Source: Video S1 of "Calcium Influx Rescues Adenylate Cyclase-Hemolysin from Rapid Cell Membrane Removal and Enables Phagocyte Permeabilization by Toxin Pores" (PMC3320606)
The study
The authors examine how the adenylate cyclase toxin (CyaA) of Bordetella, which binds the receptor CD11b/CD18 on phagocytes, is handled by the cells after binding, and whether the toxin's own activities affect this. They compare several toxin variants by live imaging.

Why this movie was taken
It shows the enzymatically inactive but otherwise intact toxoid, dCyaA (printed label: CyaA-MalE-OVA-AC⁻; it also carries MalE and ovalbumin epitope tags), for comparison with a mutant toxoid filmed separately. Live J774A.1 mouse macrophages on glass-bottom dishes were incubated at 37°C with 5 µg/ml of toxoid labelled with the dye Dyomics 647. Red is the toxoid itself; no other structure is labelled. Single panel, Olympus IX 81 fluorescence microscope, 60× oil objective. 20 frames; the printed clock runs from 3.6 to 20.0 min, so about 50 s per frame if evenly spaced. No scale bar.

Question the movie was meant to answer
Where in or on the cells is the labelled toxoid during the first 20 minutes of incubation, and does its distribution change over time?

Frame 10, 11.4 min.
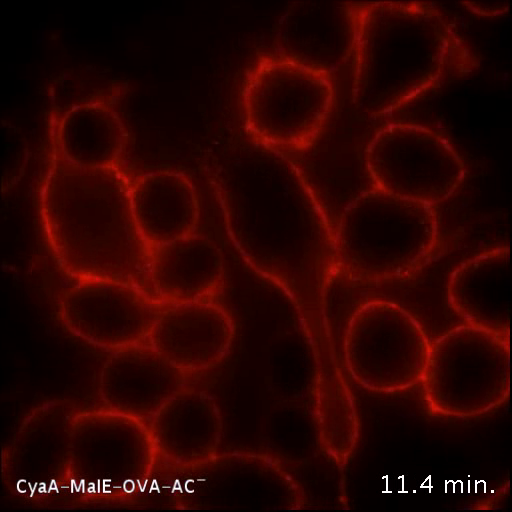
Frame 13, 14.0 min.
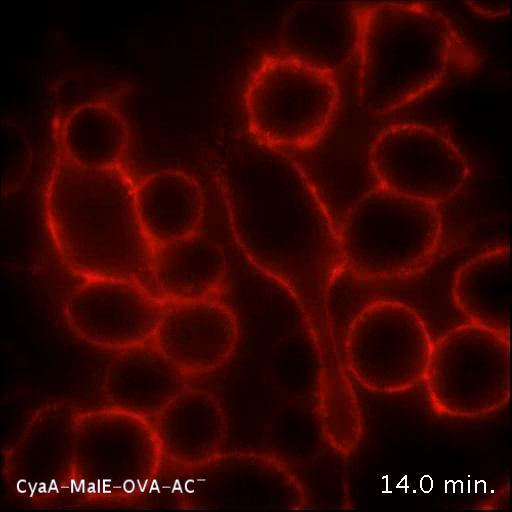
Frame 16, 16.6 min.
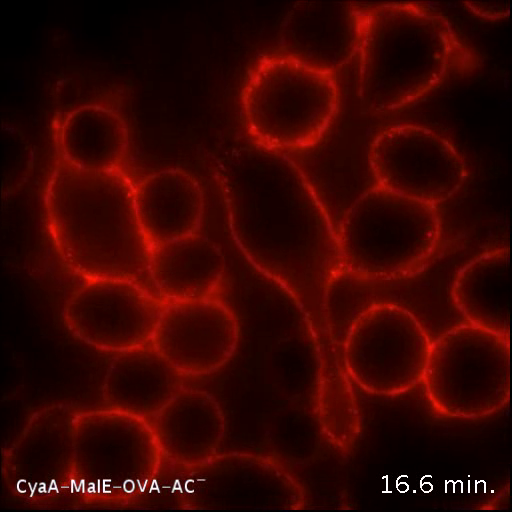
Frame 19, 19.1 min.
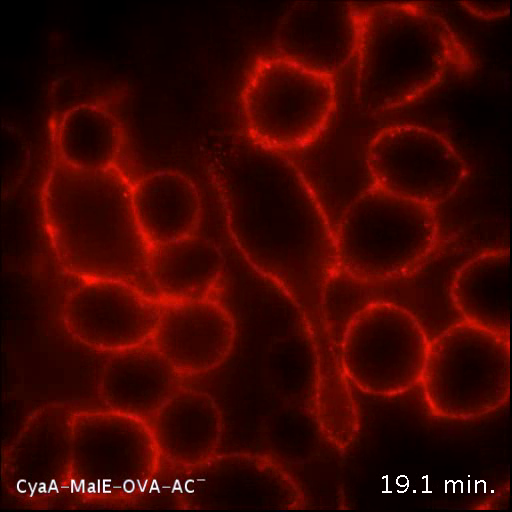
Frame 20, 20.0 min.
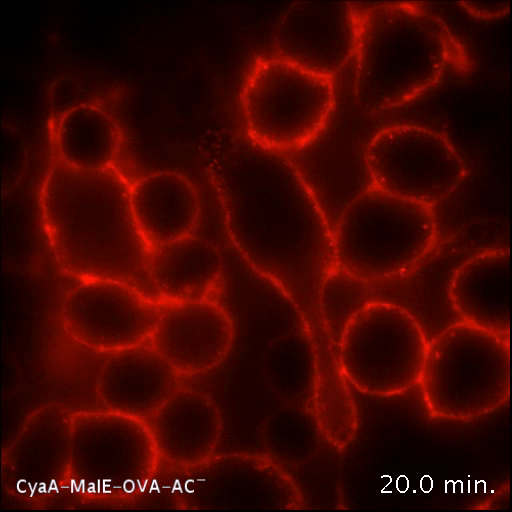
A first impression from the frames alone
Speck trail builds beyond one end of the elongated cell while its tail blunts. Seen: fine, separate specks gather just outside the dim broad end. They are sparse around 13 min and form a distinct cluster by 20 min. Over the same period the tail tip becomes blunter and its trailing strand fades. No other cell shows a comparable cluster. Inference: the cell may be drawing in at both ends and leaving toxoid-labelled membrane behind as beaded retraction fibres or migrasome-like remnants. Alternatively, it may be shedding pore-bearing membrane as microvesicles, which in other cells is a repair response to pore-forming toxins with calcium influx. Shedding would be a route off the surface other than endocytosis. The notes treat the specks and the tail separately; the link between them is a guess.

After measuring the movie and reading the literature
Toxoid specks gather beside one macrophage's end
Fine toxin specks do appear beside one end of one stretched macrophage, but that end does not measurably draw in and the specks may simply sit on a small thin lobe of the cell, which this movie cannot prove.

The question was whether a stretched macrophage leaves toxoid-coated membrane behind as it draws in at both ends. The tests that would settle it (z-stack, membrane dye, collected medium) cannot be run here, and the evidence is one cell in one movie.

The specks are real. After drift correction, spots beside the upper-left end rise from none before frame 8 to two to four in frames 13-18, then about 11 and 15 in frames 19 and 20. A cell-free window shows none in 20 of 20 frames. They begin earlier than the first reader wrote and form a cluster or loose ring, not a trail. The last jump coincides with compression-block updating, so its rate cannot be read.

The tail also changes: its tip withdraws 31 pixels and its strand fades. Twenty-two pixels of this, and most of the fading, come by frames 11-12, before the cluster is distinct; nine pixels overlap it. The broad end's upper boundary stays at y=143-147 in all frames, measured beside the cluster. Drawing in at both ends is therefore not supported.

What are the specks? The authors' Figure 1C contains the same cell. At 15 and 20 minutes, though not at 5 or 10, a faint small loop touches its left edge where the specks sit. I infer a small thin lobe carrying toxoid puncta, at about 50%. The paper describes dCyaA vesicles attached to or just beneath the membrane, and specks occur in thin processes or cell ends in other movies, though with mutant toxoid or a mix. Against this, early haze at the site may be glare, and only 2 of 7 other cells had any separate interior spots at the end. Whether the puncta lie on the surface, in pits, in endosomes or outside the cell is untested.

Rivals: an existing structure made visible by brighter label, local focus or codec updating (20%); retraction fibres, which fit the recurring speck positions (15%); shed microvesicles (10%), known for other toxins from abstracts only, with no speck seen to detach; aggregates (5%). Specks in azide-treated cells in Video S6 involve another toxoid and dye.

The paper shows the structure in Figure 1C without comment; I found no mention of shedding or retraction in the text searched. Tail loosening could relate to reduced adhesion reported for active toxin, but one cell without a no-toxoid control cannot show it. What is new is only the position of one cluster: a real but minor detail.

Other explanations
1. Existing structure made visible by rising label, local focus or codec updating, about 20%. For: mean frame intensity rises 17.7 to 61.5, block updates in frames 19-20. Against: contrast relative to local mean also rises; Fig 1C is clearer at 20' than 15'.
2. Retraction fibres or migrasome-like remnants, about 15%. For: some specks recur at fixed positions and the opposite tail retracts, still by 9 px during the cluster period. Against: broad end fixed beside the cluster, most tail change earlier, looped pattern.
3. Shed microvesicles, about 10%. For: dCyaA admits calcium (Fig 1A); shedding is reported for other pore-forming toxins (abstracts). Against: one site, no speck seen to detach, no release assay; 50 s sampling could miss detachment. S6 specks with 2DG/azide concern another toxoid and dye and do not decide.
4. Toxoid aggregates on glass, about 5%. Against: no spots in the empty window.

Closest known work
Nearest, opened: PMC3320606 (source; passages and figures): dCyaA vesicles at or beneath the membrane at 20 min; same structure visible in Fig 1C. Left as new: only the position of one speck cluster at one cell's end, undiscussed there.
PMC3044178 (opened, passages): J774A.1 cells treated with active toxin for 10 min attach about half as well to fibrinogen; integrin internalised; shedding ruled out by argument. Might bear on the tail, but active toxin and bulk assay.
PMC3772820 (opened, passages): calcium-dependent toxin endocytosis and proposed repair; no shedding found in the passages.
Not opened, abstracts only: PMC9865450, PMC6203718 (vesicle shedding removes cholesterol-dependent cytolysins, another toxin family); PMC10397319, PMC5674152 (migrasomes on retraction fibres at the rear of migrating cells).

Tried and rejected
Drift: corrected, up to 5.6 px laterally. Noise: control window empty. Global focus change: not supported. Whole-field blob counts (76 to 341) mark mostly rim texture and scale with brightness, so not used; interior counts in 7 cells did not show general puncta. Equal-distance rings could not separate haze from glare. Speck tracking and frame-to-frame correlation not trusted because compression copies blocks between frames. Retraction at both ends: not supported, though not measured at the cluster itself.

